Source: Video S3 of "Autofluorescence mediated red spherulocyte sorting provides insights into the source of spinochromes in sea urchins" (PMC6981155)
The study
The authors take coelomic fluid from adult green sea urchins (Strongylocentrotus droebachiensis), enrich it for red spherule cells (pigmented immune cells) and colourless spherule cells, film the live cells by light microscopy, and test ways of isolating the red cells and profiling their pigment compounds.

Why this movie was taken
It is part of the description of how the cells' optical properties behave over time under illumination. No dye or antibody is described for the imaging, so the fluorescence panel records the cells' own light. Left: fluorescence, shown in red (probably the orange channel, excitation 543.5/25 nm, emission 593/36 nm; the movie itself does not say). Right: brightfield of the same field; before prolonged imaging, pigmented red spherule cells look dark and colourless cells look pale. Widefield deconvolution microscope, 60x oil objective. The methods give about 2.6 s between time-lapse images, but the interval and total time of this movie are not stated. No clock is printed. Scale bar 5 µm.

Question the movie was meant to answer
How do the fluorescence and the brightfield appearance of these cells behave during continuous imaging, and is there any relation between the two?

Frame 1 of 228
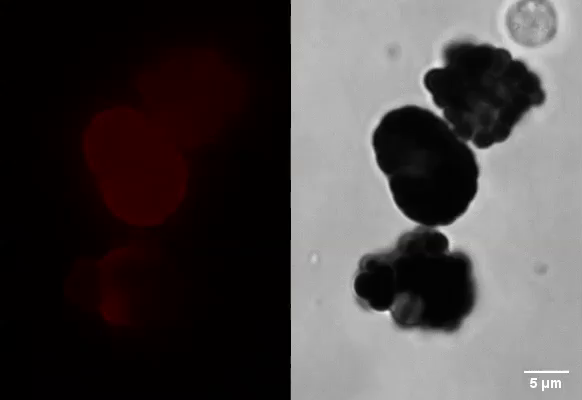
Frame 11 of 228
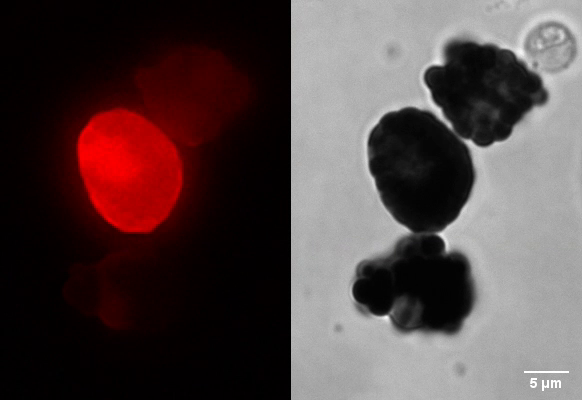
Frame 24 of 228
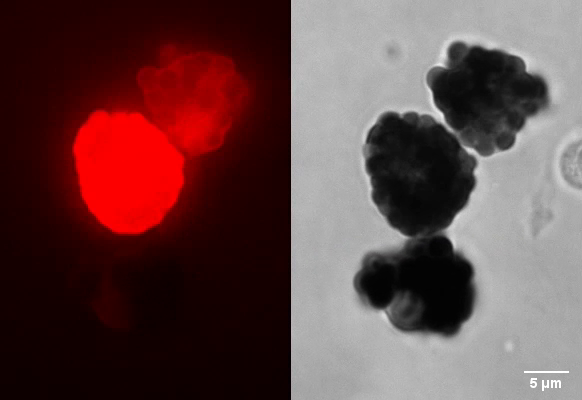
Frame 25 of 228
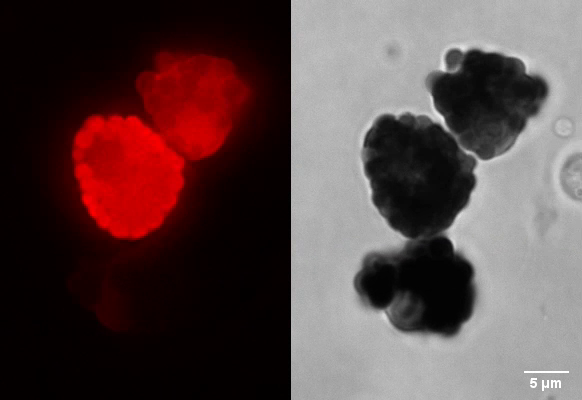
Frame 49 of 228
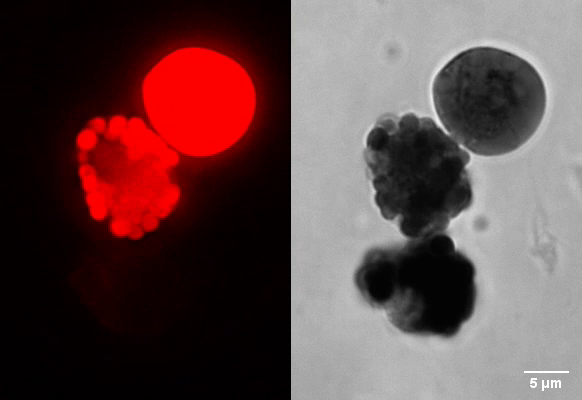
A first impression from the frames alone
The order in which the two membrane systems fail differs between neighbours and sets how pigment is released. Seen in frames: in the middle cell the smooth outline collapses at 24 while most spherules survive, and these then empty one by one. In the uppermost cell spherules lose their outlines first, the interior becomes a uniform grey sphere by 49, and everything leaves at 50. The lowest cell releases internally in pulses, fills a blister, vents at 216-218 and keeps a black core. Inference: plasma membrane and spherule membranes have separate thresholds, and their order decides between slow granular release, one burst, or partial retention. Cell age, pigment load or prior damage could set the order.

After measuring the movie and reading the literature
Urchin pigment cells light up inside before bursting
Under bright light, sea urchin red spherule cells fill with glowing material before their outline fails; what differs between neighbours is how many pigment granules outlive that moment, and a reversed order of membrane failure was not seen.

First, what could not be tested. No dye marks either membrane, the display saturates, and the light dose was not varied. Which membrane opens, what the glow is made of, and why cells differ are therefore inference. A test for two release routes came out weak.

Three neighbouring pigment cells do lose pigment differently. The middle cell's outline collapses onto its granules at frame 24 with about 5% of its absorbance lost, and the granules empty one by one. The top cell turns into a grey sphere and loses 56% of its remaining absorbance in one frame, 49 to 50. The lowest fills a blister in steps, vents at 217-218 and still has a dark core when filming ends.

The proposed reversal of order was not found. A granule-poor region of the middle cell matched the rest at first (0.98), became brightest at frame 8 (1.27), and was dimmest after the outline failed (0.80). Something soluble and glowing filled the interior first and escaped with the burst. Filling before failure was seen in 3 of 3 cells here, 1 of 1 in Video S2, and 17 of 22 in-focus collapses in Video S1, with 5 unscoreable and none against. The clearest unsaturated repeat is one S1 cell whose uniformity rose from 0.74 to 0.88, then fell to 0.57.

So the first reader is right that outline and granules fail separately, and that the state at the burst goes with the style of release. The variable seen is the amount still packed in granules, not the order. Pigment leaking from granules is the likely source: in the lowest cell a granule vanishes as fluorescence steps up. Against this, the middle cell did not darken in brightfield as it filled, and green light rose inside the S2 cell while granules were intact, so a separate cytosolic fluorophore remains possible. Swelling was not supported in the top cell.

A bolder reading, that granules which brighten early survive the burst, rests on 7 of 22 S1 collapses. Its timing test moved from p = 0.022 to 0.075 with the cut-off and to 0.55 among late cells, and some other cells keep dim granules. It is a lead.

The source paper reports sacs and pigment disappearing together under illumination, and Figure 1E pictures a filled sphere followed by exposed sacs; Figures S1 and 2 add no time course. Inner-before-outer rupture is known in malaria egress. What is left is the measured fill before failure in these cells: a new case of a known kind.

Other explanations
1. Surface membrane first in the middle cell (about 10%). For: most granules survive frame 24. Against: interior filled by frame 8; S2 cell agrees. 
2. Interior glow is a separate cytosolic fluorophore, not granule pigment (about 20%). For: paper puts green signal between sacs; in S2 green rises inside the cell while granules are still intact (median 2 at frame 90, 49 at 130, 172 at 176); no brightfield darkening in the S3 middle cell. Against: in the lowest S3 cell a granule's loss coincides with a red step; the top S3 cell's interior is visibly grey. If true, granule membranes need not have opened first in the middle cell. 
3. Age, pigment load or damage set the outcome: cannot tell. 
4. Stable partial retention in the lowest cell (about 15%): the movie ends while it is still changing; self-shading suffices (inference). 
5. Focus or drift artefact (about 3%): events coincide in both panels.

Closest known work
PMC6981155 (source, opened): same cells, same disappearance of sacs; Fig. 1E pictures fill-then-expose. Left as new: the measured interior fill before outline failure, and the comparison of end points between cells. 
PMC5824807 (opened): malaria gametocyte egress, swelling then inner then outer membrane rupture, intervals variable. Same inner-before-outer order; differs as a parasite programme, not light damage. Nearest opened paper outside the source. 
PMC10459729, PMC10189857, PMC8630627 (openings only): lysosome or granule leakage before cell death. 
PMC9471872 (opened): cell types and counts, no release imaging. Coates et al. 2018, cited there on echinochrome release, was unavailable; unchecked.

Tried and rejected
Membrane-first order: against, a check. Timing test for two routes: first p = 0.011 with an out-of-focus cell; 0.022 without it; 0.075 at cut-off 110; 0.55 in late cells. Hole contrast versus post-burst brightness rho 0.46, p = 0.028, but two windows were off-centre, so not relied on. S2 uniformity rose 0.45 to 0.78 by frame 130 with 52% saturation, then fell to about 0.55 as the mask took in halo: not usable near the burst. Area as swelling: inconclusive. Rim pixels (53) and fixed blister window: not used. S1 frame 2 is a bad decoded frame; six detections there and halo duplicates removed.

